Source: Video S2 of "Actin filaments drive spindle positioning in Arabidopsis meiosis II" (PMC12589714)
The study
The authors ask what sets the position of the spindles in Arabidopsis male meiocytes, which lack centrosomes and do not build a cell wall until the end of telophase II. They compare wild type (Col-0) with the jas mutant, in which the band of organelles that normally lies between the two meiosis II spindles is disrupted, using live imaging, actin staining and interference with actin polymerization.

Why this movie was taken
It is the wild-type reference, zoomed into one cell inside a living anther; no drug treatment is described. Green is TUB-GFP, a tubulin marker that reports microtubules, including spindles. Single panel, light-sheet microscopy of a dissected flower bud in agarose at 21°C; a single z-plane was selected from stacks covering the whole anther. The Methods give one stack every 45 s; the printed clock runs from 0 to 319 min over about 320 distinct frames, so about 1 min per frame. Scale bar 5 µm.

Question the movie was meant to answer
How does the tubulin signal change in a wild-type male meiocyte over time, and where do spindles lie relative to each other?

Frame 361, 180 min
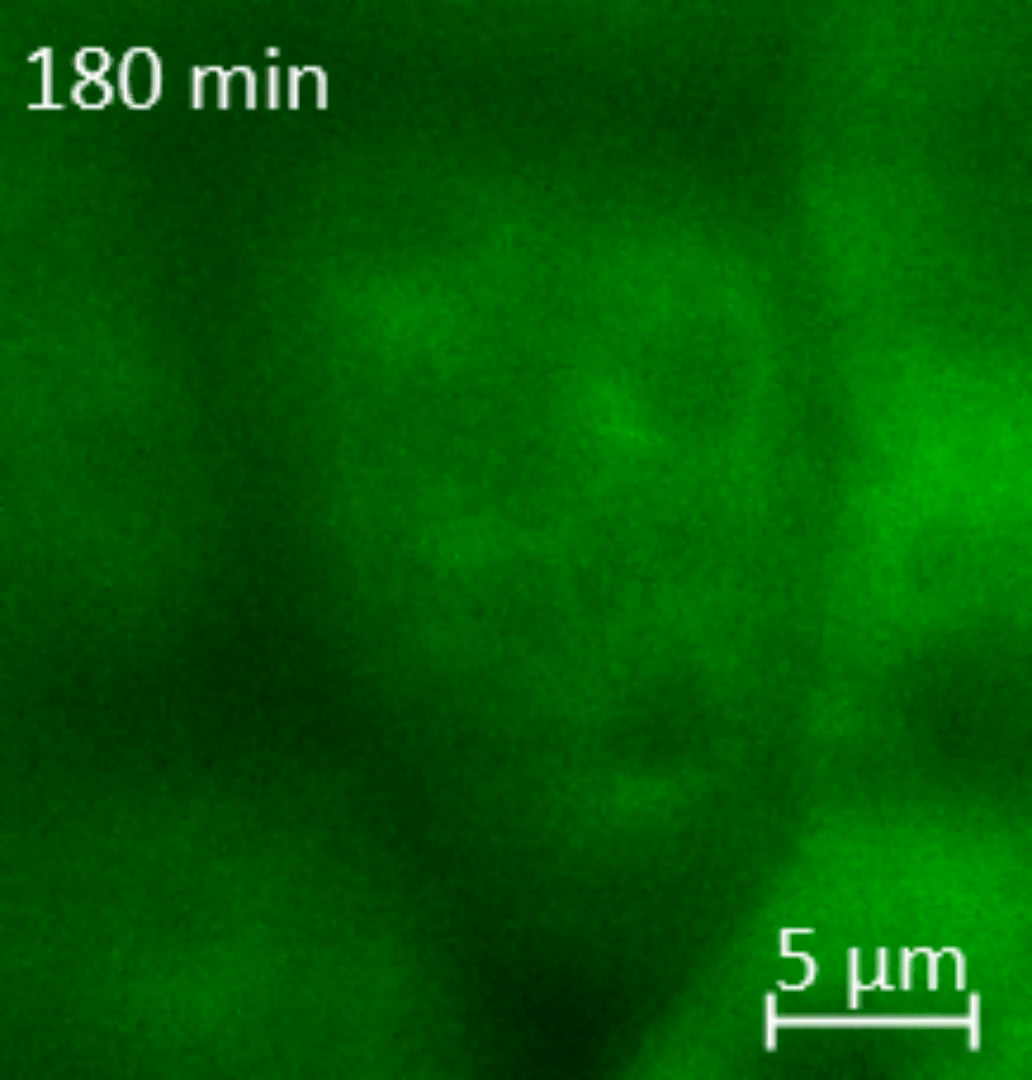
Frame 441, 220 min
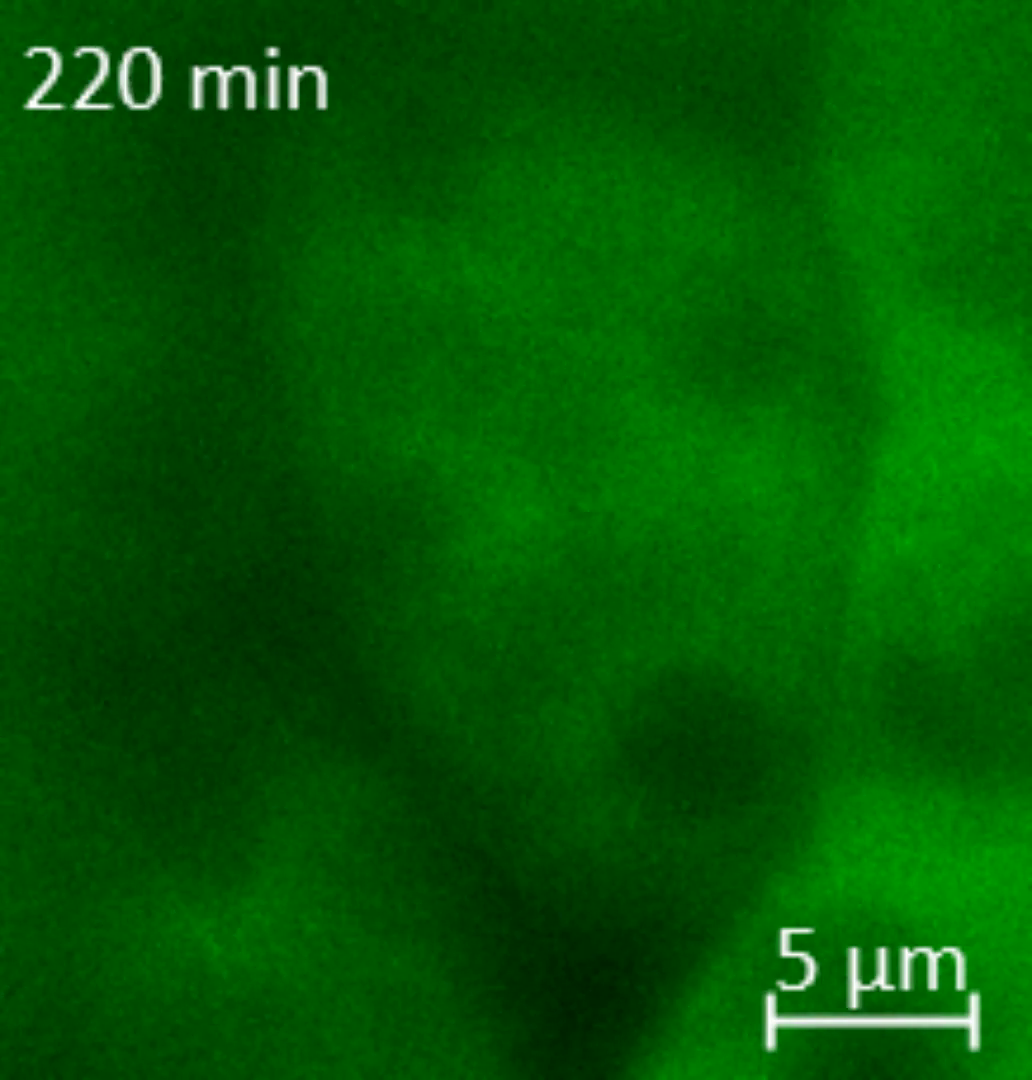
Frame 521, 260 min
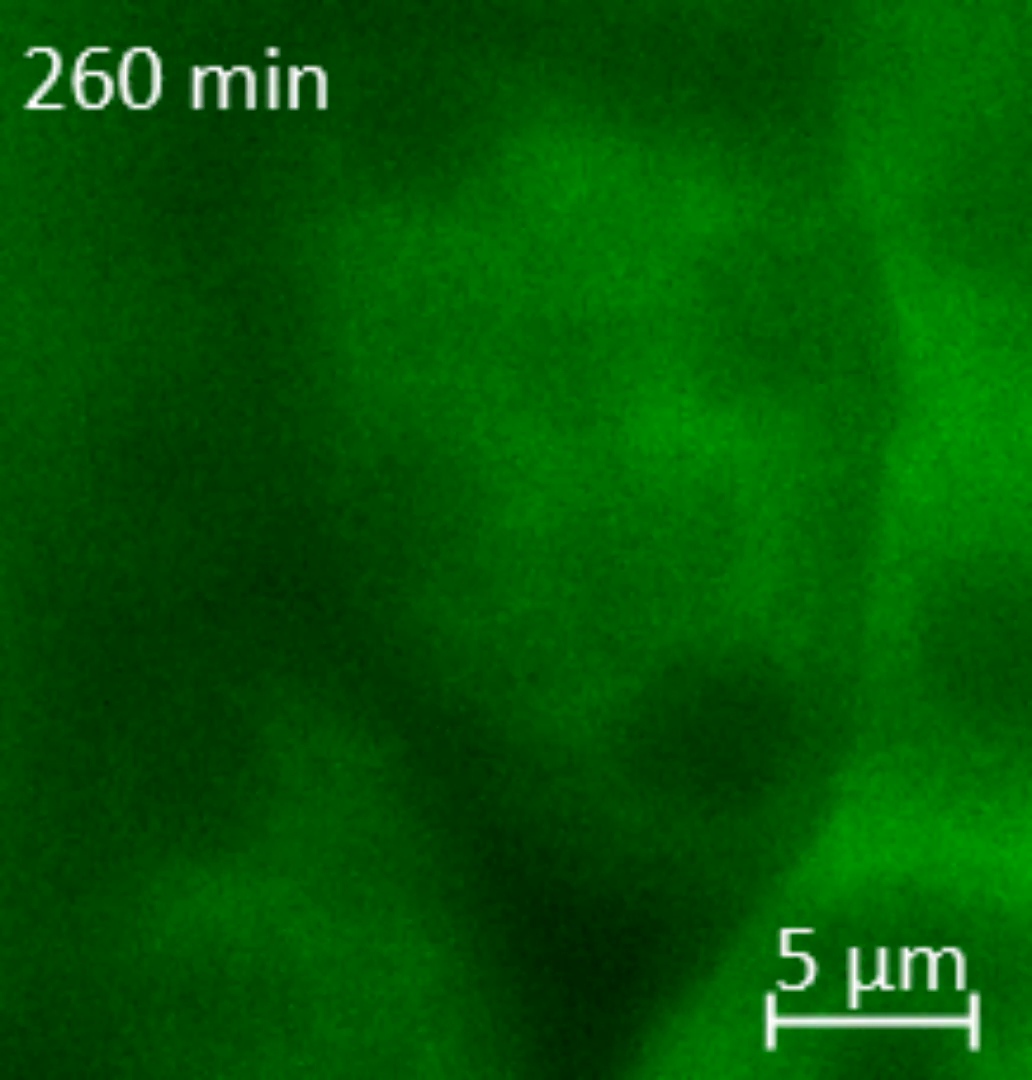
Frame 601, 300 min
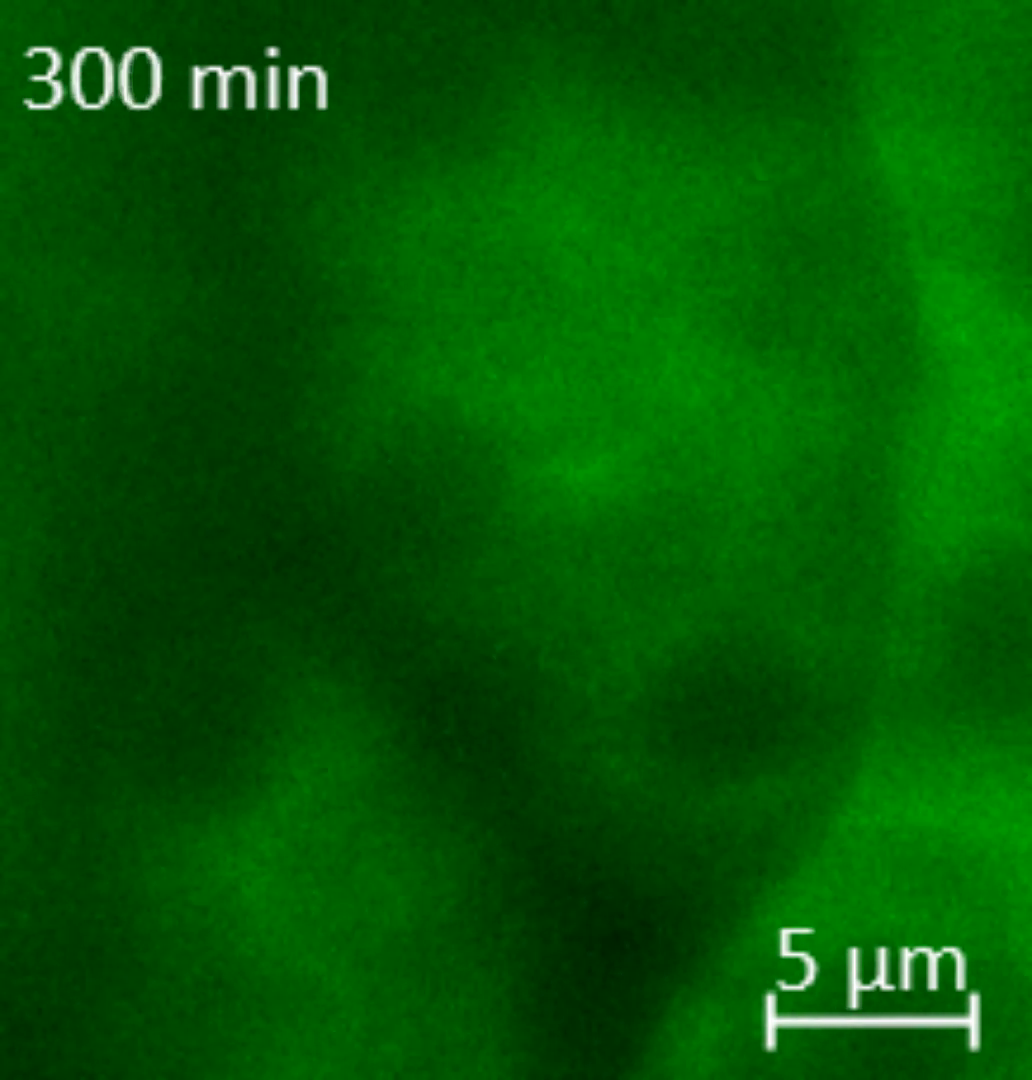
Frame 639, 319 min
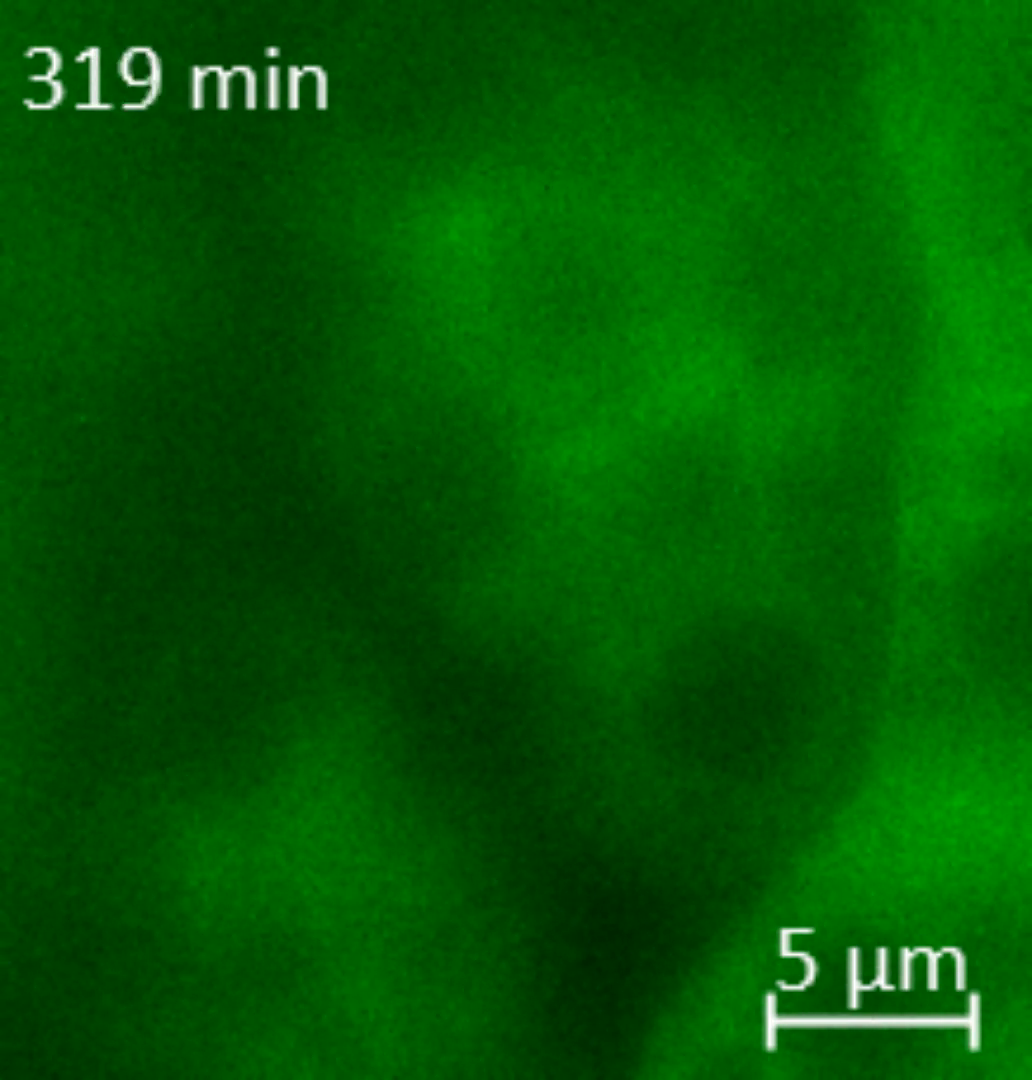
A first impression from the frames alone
A recurrent tubulin focus lasts about two hours and stays near the notch as it advances. Seen: a patch lies in nearly the same part of the cell at 191, 210, 218, 228, 236, 246, 264, 282, 300 and 310 min. It shifts inward by roughly 2-3 µm over this period, while the neighbouring dark notch also advances inward, and it becomes a short streak by 300-310 min. A patch near this place is already visible at 175-180 min, in the sister array. The notes call the patches short-lived; sampled frames instead suggest one recurring site, although it is weak at 200, 255, 273 and 292 min. Inference: it may be a spindle remnant or nucleating site reused to mark a future division plane, with the furrow growing toward it. Tubulin-rich cytoplasm squeezed beside a nucleus is an alternative.

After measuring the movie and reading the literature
Tubulin patch beside probable nucleus, not furrow mark
In one plant pollen mother cell that had just finished meiosis, a tubulin patch kept reappearing for about two hours, but the dark "notch" beside it looks like a third daughter nucleus, so the patch is most simply part of the known microtubule arrays between daughter nuclei.

The tests that would decide this case, nuclear, membrane and polymer markers and the full z-stack, cannot be run on these movies. What follows is one patch in one cell, seen in one plane.

When meiosis II ends in an Arabidopsis pollen mother cell, four nuclei share one cytoplasm until walls grow in. The first reader saw a tubulin patch return to one place for two hours beside an advancing "notch", and suggested a reused site towards which a furrow grows.

The patch is real. Its contrast exceeds 0.08 in 81% of 133 frames, against 7% and 17% in plain cytoplasm, and its raw signal is over 5% brighter than cytoplasm further inward in 79% of frames. It comes in eight bouts and loses correlation within about 5 min. It shifts about 2.9 µm inward.

The notch is probably a nucleus. At 7 of 7 times it is a closed disc of nuclear size, although its rim is faint on the cell-edge side. Patch and disc drift in the same overall direction, but their detrended positions are uncorrelated (r about 0.1 or less), so I do not claim that the patch is attached to it. A dark corner below the disc stays 3.3-5.0 µm from the patch; it closes by about 0.7 µm after 235 min, on a line that is itself unreliable. I saw no furrow reach the patch.

Is this special? A first rim test failed its controls. A second one asks whether the side of a nucleus that faces the cell centre is brighter than its flanks. It was met by 4 of 6 nuclei in three other wild-type cells and 2 of 4 in two jas cells, against 13% of 160 random places. Within this cell the two clear nuclei met it; the nucleus beside the reported patch did not (9 of 24 windows, though 21 of 24 were brighter by any margin). So inward-facing enrichment is common in the six cells looked at, but this patch is a weak example by that measure.

The paper uses the movie for spindle distance and does not describe these patches. Radial arrays around telophase II nuclei are known in fixed cells (PMC3084865; PMC7181631), and phragmoplast-like arrays lasting until cytokinesis are known live (PMC6559805).

I put 0.75 on the patch being part of those arrays, 0.17 on unpolymerised tubulin in squeezed cytoplasm, and 0.06 on a landmark or remnant. What might be new is minute-scale fluctuation at one site, which focus change could also produce. Interest is low.

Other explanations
(1) Unpolymerised tubulin in cytoplasm squeezed beside a nucleus: for, contrast is low, no filaments are seen and the strict sector test was not met; against, it is brighter than cytoplasm further in and becomes a streak. Probability 0.17. (2) Spindle remnant or reused nucleating site that marks a division plane and draws a furrow: for, the site recurs, and the dark corner closes on it by about 0.7 µm after 235 min; against, the supposed furrow is a closed disc at 7 of 7 times and the measured corner stays 3.3 µm or more away. A bright patch lies by the upper nucleus at 180 min, but continuity was not shown. Needs membrane and MAP65-3 markers. Probability 0.06. (3) Filter, camera or drift artefact: against, plain-cytoplasm controls are low and raw intensity peaks there. Probability 0.02. Focus change may cause some of the waxing and waning under any reading; not testable in one plane.

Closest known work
Nearest: PMC6559805 (passages opened), live WT Arabidopsis male meiocytes with TagRFP-TUB4; phragmoplast-like structures after meiosis II (state 14) last until cytokinesis. Same cell type, stage and live tubulin; the passages read do not follow one patch by the minute. PMC3084865 (passages opened): radial array around each WT telophase II nucleus; same stage, fixed. PMC7181631 (passages opened): internuclear phragmoplast-like radial arrays precede callose walls; fixed. PMC10998459 (passages opened): Arabidopsis male cytokinesis is centripetal; in such unidirectional cytokinesis the phragmoplast occupies the entire division plane. PMC5807348: seen in search only. Left as new: only the minute-scale waxing and waning of one patch in one cell, confounded with focus.

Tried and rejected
Rim-maximum test on 13 nuclei: not usable. It missed the known patch (12% of windows; disc tracker probably slid to the cell edge, centre/inner 0.63), and many random cytoplasm points scored as high. Replaced by the sector test with 160 random controls; there S1 A1, S1 B2, S3 nucleus 1, S4 bottom and the S2 third nucleus failed. Phase correlation gave near-zero shifts despite visible nuclear motion, so it was not used. Upper-nucleus tracking was lost late. A 0.05 contrast cut passed every frame and does not discriminate. Rim radii were capped at 3 µm. The corner-edge line jumps between 220 and 235 min.

